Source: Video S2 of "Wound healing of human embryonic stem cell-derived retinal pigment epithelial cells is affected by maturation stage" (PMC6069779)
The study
The authors scratch monolayers of retinal pigment epithelial (RPE) cells, differentiated from human embryonic stem cells and cultured for 9 or 28 days, with a pipette tip. They image calcium about 15 min or 7 days later, both unstimulated and after touching one cell, and compare wounded with non-wounded areas.

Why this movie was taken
It is an example of the mechanical stimulation test on a culture wounded on day 28 and left 7 days to heal (28d + 7d). One cell is touched with a glass micropipette during recording; in such samples the cell chosen lay in the healed area. Cells are loaded with Fluo-4 AM (grey, brighter when cytoplasmic calcium rises). Single widefield fluorescence panel. The arrow marks the stimulation site (yellow in the frames, called white in the caption). The printed clock runs from 0 to 301 s; recording was 2 frames per second. The exact moment of touch and the scale are not given. The dark upper right region is not labelled.

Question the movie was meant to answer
Does calcium change in the touched cell or elsewhere in the monolayer, and if so where and when?

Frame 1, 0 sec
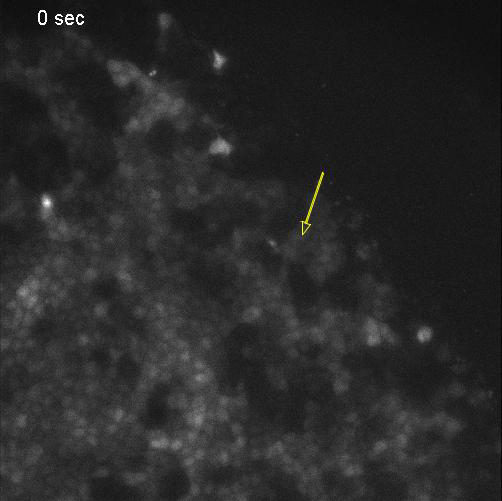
This is a sheet of human stem-cell-derived retinal pigment epithelium, in which neighbouring cells form a barrier and share signals. In epithelia generally, resting cells keep cytoplasmic calcium low by pumping it into the endoplasmic reticulum and out across the plasma membrane. Touching a cell can let calcium in through stretch-sensitive channels or membrane damage. Neighbours may then respond to IP3 or calcium passing through gap junctions, or to released ATP acting on purinergic receptors, which drives IP3-dependent release from their stores. The touch therefore tests whether a cell in the healed area can raise calcium and recruit the rest of the sheet a week after wounding.

For now the epithelium looks like an unstimulated baseline: Fluo-4 is dim around the arrowed site, and no bright focus or front is centred there. Cells deeper in the sheet form brighter and darker patches, and a few isolated cells near the margin stand out. Because Fluo-4 brightness also depends on dye loading, cell thickness and probably pigment, these differences cannot be read as calcium levels; only changes over time can. The adjoining dark region may be wound still without cells, or poorly loaded or out-of-focus tissue; this frame cannot tell which.

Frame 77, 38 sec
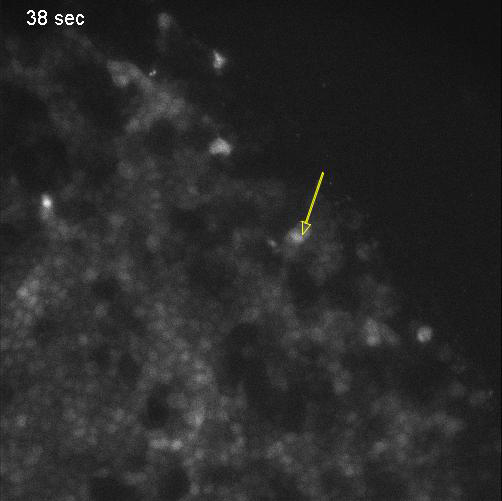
The touched cell has raised its cytoplasmic calcium, and a few seconds later it recruits a small group of neighbours. Fluo-4 at the arrow tip jumps between 15 and 16 s, peaks at about 19 s and has lost roughly a quarter of that rise by 38 s. A rise within one second probably reflects calcium entering through stretch-sensitive channels or a small membrane tear, perhaps boosted by release from the endoplasmic reticulum; a pipette pushing the cell into focus could add brightness. The patch is the size of one or two cells.

From 20 to 23 s, separate cells within about three cell widths brighten by roughly a quarter to two thirds, peak by about 23–27 s and return to near baseline by about 38–40 s. One cell about five widths away joins at 20–22 s and another, about seven widths away, brightens at 28 s, though that one could be coincidence. A lag of four to five seconds fits a messenger moving outward better than direct stretch at first contact, although a later pipette movement cannot be excluded. In a model of a human RPE cell line, stretch channels act near the touch while gap junctions and a secreted ligand carry the signal farther (PMC4466493). The response here fades within a few cells, so the messenger probably falls below threshold quickly. Deeper in the sheet, scattered single cells also flicker up and down, with no order that links them to the touch.

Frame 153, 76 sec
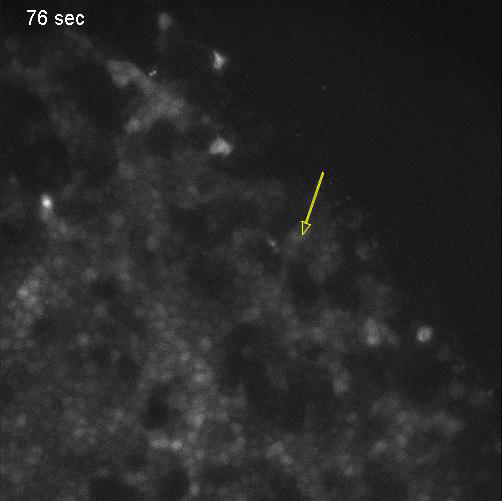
The touched cell brings most of its calcium rise back down, ending the main transient in just under a minute. Its Fluo-4 signal declines steadily, with about half of the rise left near 50 s, then falls faster between about 62 and 70 s and levels off. The entry or release that sustained the rise has therefore probably stopped, letting pumps in the endoplasmic reticulum and plasma membrane catch up. The late drop could mark a membrane tear resealing, channels closing or the pipette leaving; dye loss or a focus change could also dim the cell. Recovery is not complete: the cell settles about a third brighter than before the touch. Bleaching alone cannot explain the fall, because the rest of the sheet dims by only a few percent.

The neighbours that joined are already back near their own baseline by about 40 s, well before the touched cell, and no second front follows. Their briefer response suggests that the signal passed to them was short-lived, or that they stopped answering it, rather than that they shared the touched cell's prolonged calcium load. A few cells far away show transients of their own lasting tens of seconds, which fits spontaneous store release better than a late wave.

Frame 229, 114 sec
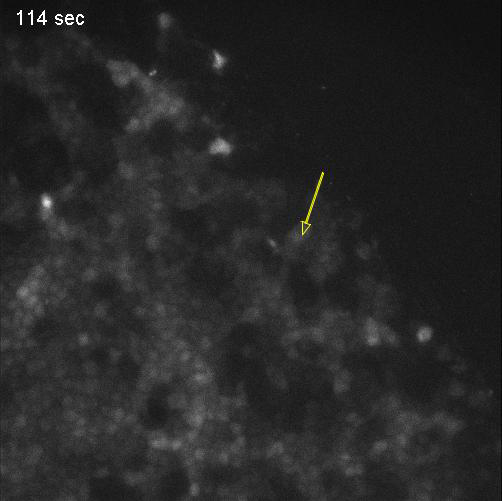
The touched cell holds a new, slightly raised level: from 76 to 114 s its Fluo-4 signal is flat, with no second rise, but stays about a third above its level before the touch while its neighbours have slowly dimmed. Its pumps are therefore probably balancing a little continued calcium entry, although a lasting change in the cell's shape or focus after the touch would look the same. The cell has not turned into a dark gap, which argues against it having burst and lost all its dye.

Far from the touch, individual cells raise their signal by about a quarter to a half on their own. One deep cell peaks twice, near 80 and 96 s; others peak near 83, 90 and 91 s, lasting from about ten seconds to more than half a minute. They lie well apart, start in no outward order, and the cells between them and the touch stay quiet. Spontaneous release from stores is therefore more likely than a late wave, although a diffuse effect of the touch cannot be excluded. The sheet is thus not silent: its cells can make calcium transients, but these do not spread visibly.

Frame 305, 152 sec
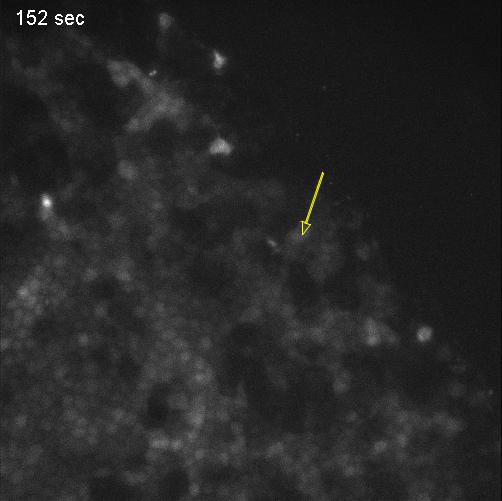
The touched cell keeps its modestly raised, steady Fluo-4 level from 114 to 152 s, with no second transient. More than two minutes after the touch it is holding its calcium balance, so a large open membrane tear looks unlikely; a small persistent leak or a change in shape remains possible.

Elsewhere, single cells continue to signal by themselves. One cell about thirteen cell widths from the touch brightens clearly from about 120 s and stays high from about 136 s. At least three others deeper in the sheet produce transients of roughly 10–25 s within the same interval. No cells between them and the touch brighten in sequence, so spontaneous store release in individual cells is more likely than a late wave. A cell may brighten while those touching it do not, which suggests that such events are too weak to cross to neighbours.

Beneath these events, the whole sheet dims slowly and evenly without a starting cell or front, as bleaching would produce.

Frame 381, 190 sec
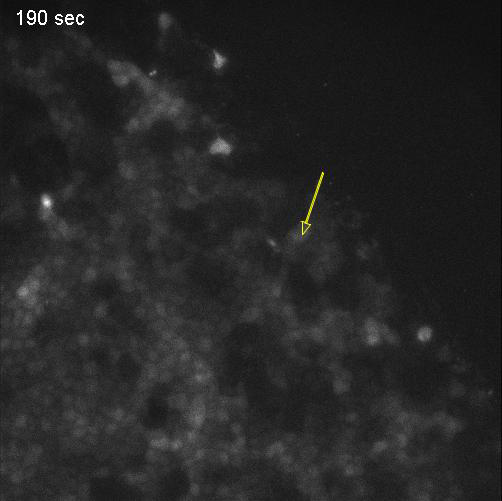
The touched cell remains steady from 152 to 190 s, still above its level before the touch, with no second transient and no front moving outward. Almost three minutes on, a late wave from it is now very unlikely.

A cell four or five cell widths from the touch, which had also brightened at 17–50 s, raises its signal again: it climbs from about 160 s, by roughly a third, and is still high at 190 s. Its earlier rise began at 17–18 s, before that of the nearer neighbours. Together with this repeat, that suggests a cell prone to transients of its own, so not every rise around the touch need have been caused by it.

The far cell that brightened earlier dims gradually over this interval, and another deep cell peaks twice, near 155 and 183 s. Slow rises and falls like these fit stored calcium being released and pumped back. A general focus change is unlikely, because nearby cells hold nearly steady. None of these cells recruits its neighbours, so the signal again stays local.

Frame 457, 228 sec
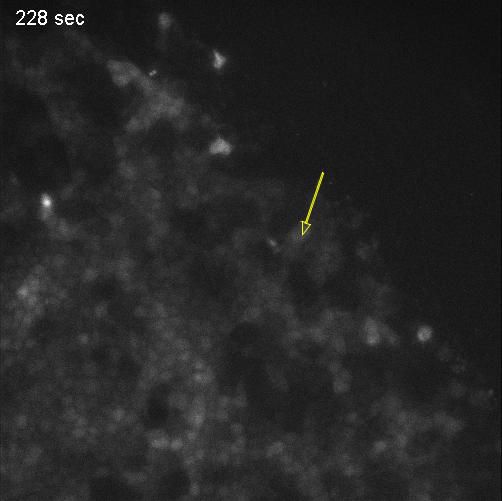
The touched cell stays steady from 190 to 228 s, with no renewed transient, while cells scattered through the sheet go on signalling singly. The cell near the touch that had brightened a second time returns to its baseline by about 210 s. A far cell stays bright from about 190 s to 220 s, two deep cells produce briefer rises near 198 and 213 s, and another far cell starts to rise at about 205 s.

These cells lie in different parts of the sheet and start in no outward order, so they are more probably driven by their own stores than by the touch. Some of them had already fired earlier, which suggests that individual cells differ in how excitable they are. Their activity shows that the stores and release channels work in at least some cells. The short reach of the touch response therefore more likely reflects limited passage of messenger between cells, or few responsive receptors, than a general loss of releasable calcium. Nothing in this movie, such as added ATP, tests the receptors directly.

The sheet as a whole keeps dimming slowly without a front, so bleaching is more likely than a coordinated fall in calcium.

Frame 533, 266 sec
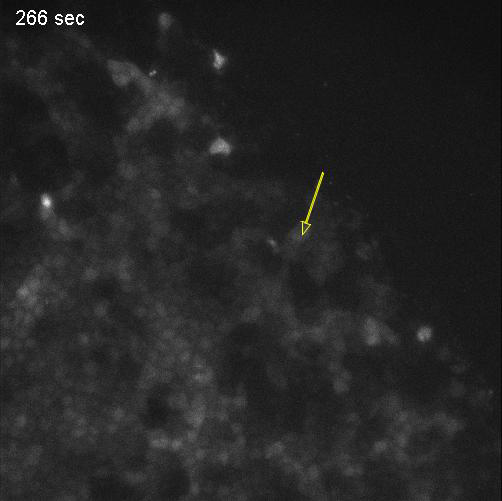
About four minutes after the touch, the touched cell is still steady and slightly brighter than before it, and no cell recruits others. Spontaneous activity looks sparser than before: from 228 to 266 s one far cell stays raised until about 240 s and recovers by about 255 s, another goes up and down weakly, and a third begins to rise near 262 s. Fewer events could mean that stores are depleted or that the cells are settling, but bleached dye also makes small rises harder to detect.

Between these events most cells keep their rank of brightness, so much of the patchiness probably reflects how much dye each cell holds, its thickness or its pigment, although steady differences in resting calcium cannot be excluded. The bright, isolated cells at the margin stay bright and show no large transient. They may be rounded cells that hold more dye in the light path, or stressed cells with lastingly high calcium; one dye at one wavelength cannot tell these apart. Either way, their brightness is not a response to the touch, since they were already bright before it.

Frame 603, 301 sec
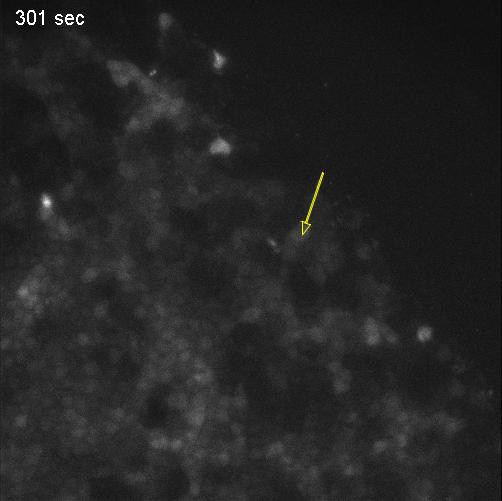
The touched cell ends the recording steady and still brighter than before the touch, while one or two far cells signal on their own. One deep cell, which had already fired near 125–145 s, brightens again by about a third, peaks near 282 s and is only partly recovered at 301 s; another falls back from a smaller rise by about 288 s.

Over the whole movie, then, touching one cell in the healed area produced a calcium rise between 15 and 16 s that lasted just under a minute, followed from about 20 s by a brief response in a handful of cells, mostly within about three cell widths. No wave crossed the monolayer. The touched cell could pass on a signal, but that signal died out quickly. Because scattered cells made transients of their own throughout, stores can release calcium in this sheet. Weak coupling, little ATP release or few responsive receptors may set the short range, and the touch may simply have released too little messenger. One touch, without a non-wounded sheet beside it, cannot show whether healing limits the spread.

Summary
This retinal pigment epithelium is a sheet of neighbouring cells that keep resting cytoplasmic calcium low with pumps. In a model of a human RPE cell line, a touched sheet admits calcium through stretch-sensitive channels and passes the signal on through gap junctions and a secreted ligand (PMC4466493). Here, a week after wounding, the touched cell's Fluo-4 signal jumped between 15 and 16 s, probably through such channels or a small membrane tear, perhaps with store release. It peaked near 19 s, declined steadily, dropped faster at 62–70 s, then stayed about a third above its earlier level, before slow dimming of the sheet. From 20–23 s a handful of cells, mostly within about three cell widths, also brightened, and they recovered by about 40 s. No wave crossed the monolayer. Throughout, scattered single cells raised and lowered their signal over about ten seconds to more than half a minute without recruiting neighbours. The sheet otherwise kept most of its pattern and lost about a quarter of its brightness, probably by bleaching.

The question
Calcium very probably rises in the touched cell at 15–16 s and then, four to five seconds later, in a small group of nearby cells. The neighbours peak at about 23–27 s and are back near baseline by about 40 s, whereas the touched cell takes until 70 s. One cell about seven widths away brightens at 28 s and may be the outer edge of this response or a coincidence. Beyond that, rises are single, scattered and in no outward order, so they are probably spontaneous; with only 15 s recorded before the touch, their resting rate is uncertain. In the companion recording from a younger culture (9d + 7d), the response spread over a much wider area. The movie therefore answers where and when for this touch, but one recording cannot show that culture age or healing set the range.

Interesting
First, the neighbours respond after a lag and recover before the touched cell. This suggests a brief messenger, such as ATP or IP3, rather than calcium draining from the touched cell, but a second pipette movement could also cause it. I am confident that neighbours brightened, less sure why. Apyrase, P2 receptor blockers and gap-junction blockers, with the pipette position recorded, would separate these.

Second, many distant cells show transients of their own, some repeatedly, and one lies only four or five cell widths from the touch. I am fairly sure that they are real, because the sheet neither moves nor loses focus, but only moderately sure that they are calcium release from stores. Longer unstimulated recordings, a ratiometric dye and thapsigargin would test this.

Third, the touched cell stays brighter than before to the end, despite bleaching around it. It may keep a small calcium leak, or the pipette may have changed its shape or focus. Confidence in the brightness is moderate, because the arrow overlaps the cell; confidence in the cause is low. Calcium-free medium, a membrane-repair dye and a ratiometric dye could tell these apart.

